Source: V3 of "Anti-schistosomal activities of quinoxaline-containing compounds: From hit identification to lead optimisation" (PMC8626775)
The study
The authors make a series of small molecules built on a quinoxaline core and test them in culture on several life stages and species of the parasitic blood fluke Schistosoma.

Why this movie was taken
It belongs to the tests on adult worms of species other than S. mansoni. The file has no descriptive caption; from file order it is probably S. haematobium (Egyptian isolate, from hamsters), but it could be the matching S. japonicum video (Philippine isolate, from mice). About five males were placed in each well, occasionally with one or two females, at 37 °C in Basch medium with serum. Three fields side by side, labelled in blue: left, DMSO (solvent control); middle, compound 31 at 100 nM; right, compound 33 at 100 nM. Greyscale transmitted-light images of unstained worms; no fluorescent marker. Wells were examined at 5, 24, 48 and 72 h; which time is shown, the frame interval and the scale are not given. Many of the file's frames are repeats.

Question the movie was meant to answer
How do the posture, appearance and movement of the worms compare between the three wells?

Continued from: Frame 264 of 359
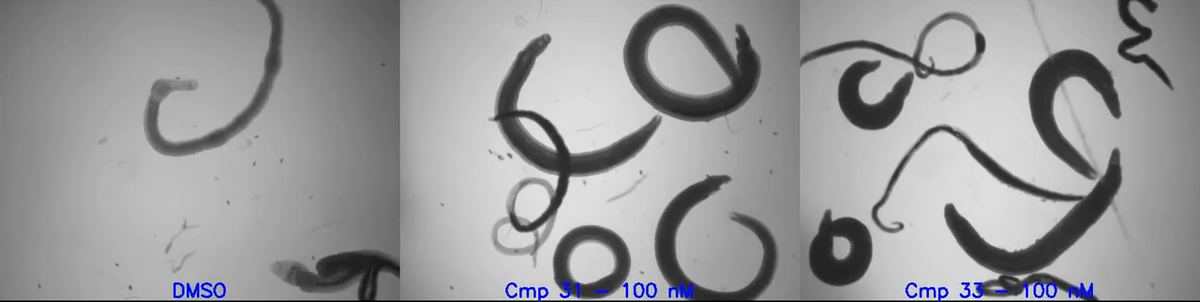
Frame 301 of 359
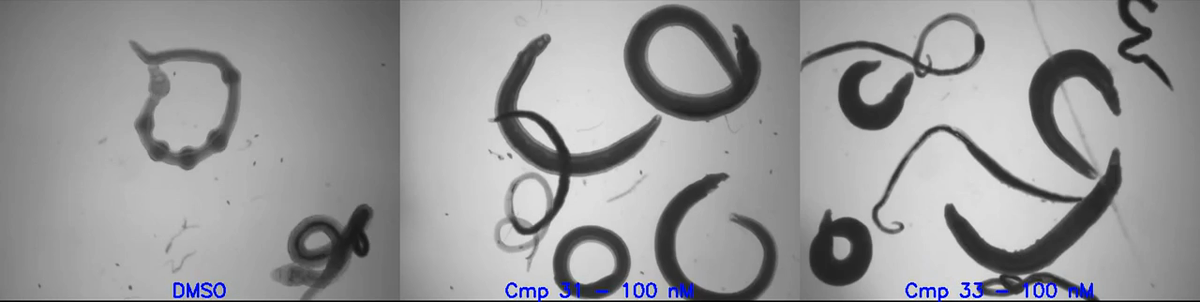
The upper solvent worm passes from coiling to segmented squeezing of its body wall. Its pale forebody first lengthens and thins, probably by circular contraction, while its tail sweeps round and its rear crosses the forebody, forming overlapping loops. The coil then opens, the forebody shortens into a blunt bulb, and about five swellings sharpen along a body that had just been smooth. Alternating zones of longitudinal shortening and circular squeezing would produce this beading, but the gaps between views cannot show whether waves are travelling. The tail finally swings in against the head. The neck swelling, which I had treated as muscle contraction, may instead be largely the ventral sucker region, since it persists where the pale forebody meets the darker body.

The paired male lifts his dense fold into a coil with a blunt, probably doubled, fold standing upright beside it, his pale end staying nearby. The female's hairpin stays visible, first hanging below the fold and then looped beside the upright part, so she remains with him.

Males with either compound hold their main curves, but the arched male in compound 33 recoils its tapered end twice more. The thin worm in compound 31 slowly stretches its pale loop.

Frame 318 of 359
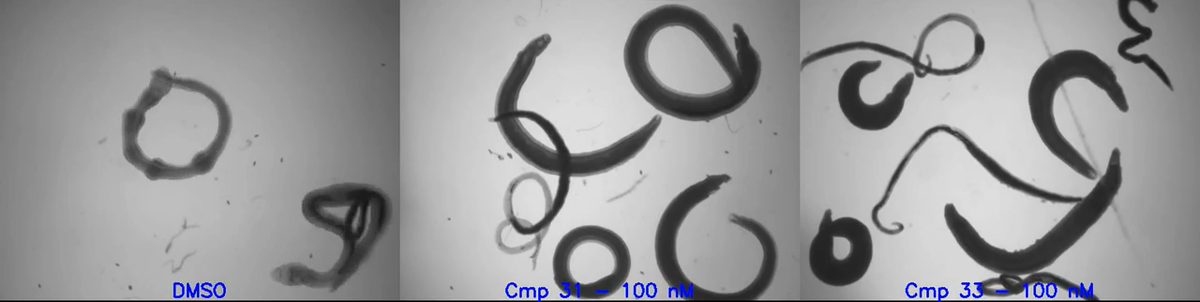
The upper solvent worm relaxes much of its beading while closing into a ring. Its tail first slides past the head, then draws back in steps until the tip rests at the head. The swellings flatten along the rear half, leaving two or three mainly nearer the head, so most of these local longitudinal contractions were reversible and could fade while the overall bend was kept.

The paired male unrolls his coil into a hook, holds it with small shifts, then lifts it into an open triangular loop beside his nearly stationary pale end. The blunt projection of the hook opens out as a bend, so it was probably a fold seen edge-on. The female's hairpin folds against the hook and then lies open inside his loop, showing that she remains with him, probably still carried passively.

Males and thin worms with compound 31 hold their postures. With compound 33, the arched male again curls its tapered end inward and springs it out, while the thin worms barely move. The contrast in whole-body bending persists.

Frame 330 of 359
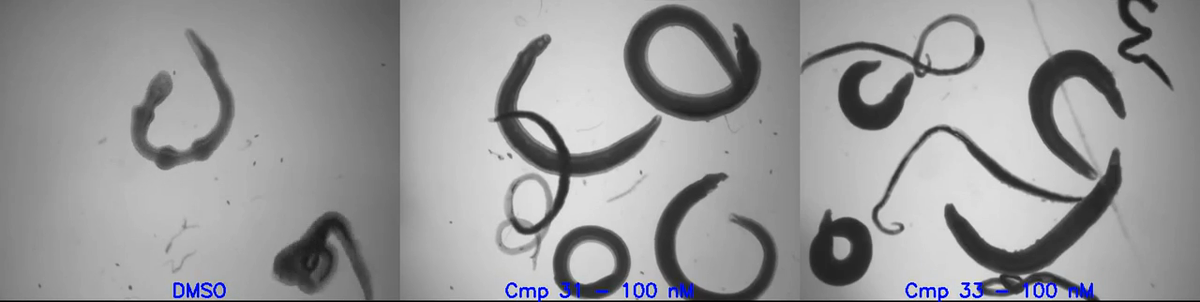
The paired male in solvent collapses his open loop into a fold while his far limb stretches away. The loop first narrows and this limb swings clear of the part leading to his pale blunt end. The whole fold then drops over that end, hiding it, while the limb reaches out of view. Longitudinal contraction probably closes the fold, with circular squeezing slimming the limb. The female's hairpin no longer just tilts: its strands converge and its tip gathers into a small ring, later seen inside the fold. She may be twisting or contracting herself, which weakens the purely passive reading, but compression by the male or viewing angle could look the same.

The upper worm slips its tail past its head, then swings it outward, opening the ring into a horseshoe. Swellings along the opposite half persist, so local contractions can outlast a change in overall bend.

Males and thin worms with compound 31 hold their postures. With compound 33, the arched male curls its tapered end slowly inward again, while the other males stay still.

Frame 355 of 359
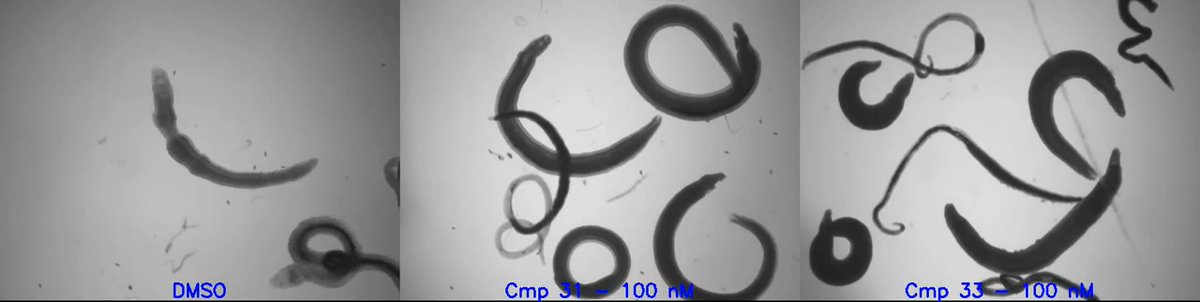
The upper solvent worm reopens from a horseshoe into a shallow arc, so its bending stays reversible almost to the end of the movie. Its tail first curls inward and the swelling near it smooths out, then the tail sweeps outward in two large steps. Longitudinal muscle along the inner curve probably relaxes as the outer side shortens. Its head end stays nearly in place while lengthening from a bulb. The foremost mid-body swelling persists and ends nearer the neck, because it creeps forward or the stretch between them shortens.

The paired male loosens his fold, uncovering his pale blunt end, then opens into a round loop with his far limb running out of view. The female's gathered ring first widens into an open loop, so that gathering was reversible, then closes to a dark knot at his crossing. Overlap could explain the knot, so her own contraction remains unproven.

Males with either compound hold their main curves, but the arched male in compound 33 springs its tapered end outward and curls it in once more. This fits lost locomotion with weak local contraction persisting, so at least this male is not fully paralysed.

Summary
Adult schistosomes bend by shortening longitudinal muscle on one side, lengthen by squeezing circular muscle, and probably hold on with suckers. Times are frame numbers, because the interval is unknown; each view is held for about six frames, so about 60 distinct views underlie the movie.

In solvent, both worms changed posture throughout. The upper worm kept its head nearly in place while its body passed from ring (frame 1) to U (168), shallow arc (180–192), overlapping coils (285), beading (301), ring (318) and arc again (355). Local swellings came and went, so these contractions were reversible, although the neck swelling may be the ventral sucker region. The paired male wound into a ball (126), opened into an arch (156–168), folded (264) and reopened into a loop (355). His female, her slack middle looped out of the gynaecophoric canal, apparently stayed with him.

Males with either compound kept their main arcs and rings, but small movements survived. With compound 33, one arched male slowly curled its tapered end inward and sprang it outward about every 23 frames, and a thin worm swung toward the curled male beside it (69–93), back (147), then toward him again (195). With compound 31, a thin worm hooked and straightened its free end (159–195), and one male's thicker end sagged inward by half his width, then lifted partly back.

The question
The movie answers this largely. Solvent worms repeatedly coil, straighten and reach; about 9% of their field changes between successive views, against about 1.3% with either compound, although the treated wells hold more worm. Treated worms lose whole-body bending but keep weak movement of body ends, so they are not all paralysed. On the WHO-TDR scale used elsewhere, occasional movement of head and tail only scores 2 of 4 and total absence scores 0 (PMC8791529); the liveliest treated worms resemble the former. The two compounds cannot be ranked. Treated males look stouter and darker, passing about 30% (compound 31) and 25% (compound 33) of the background light against about 50% in solvent, and thin worms lie outside them. Sustained contraction could explain this, but worm size, magnification and lighting may differ. Few worms, no pre-treatment view and unstated species and exposure time limit the comparison.

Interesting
1. With compound 33, one male's tapered end recoils outward 15 times between frames 27 and 345, while two neighbouring males hardly move. A local rhythm may survive when coordinated bending is lost. Confidence is high for the repeated movement and low for its source, and sparse sampling could disguise a faster rhythm. Film at a higher frame rate with a timed clock and test serotonin, which stimulates schistosome movement (PMC3894222).

2. Thin worms, probably females, make some of the largest movements in both treated wells. Females may keep some muscle activity for longer. Confidence is moderate for active movement, because the movements reverse while a free particle in the compound 31 well drifts steadily one way; it is low for a sex difference. Track single-sex worms over a dose series, with heat-killed worms as a drift control.

3. Most treated males hold their curves, which could mean tonic contracture, as in the spastic paralysis caused by praziquantel (PMC6901322), or simply arrested posture. Confidence is high for the held posture, low for its cause. Measure body length before and after dosing, test washout, and apply muscle relaxants or calcium-free medium.

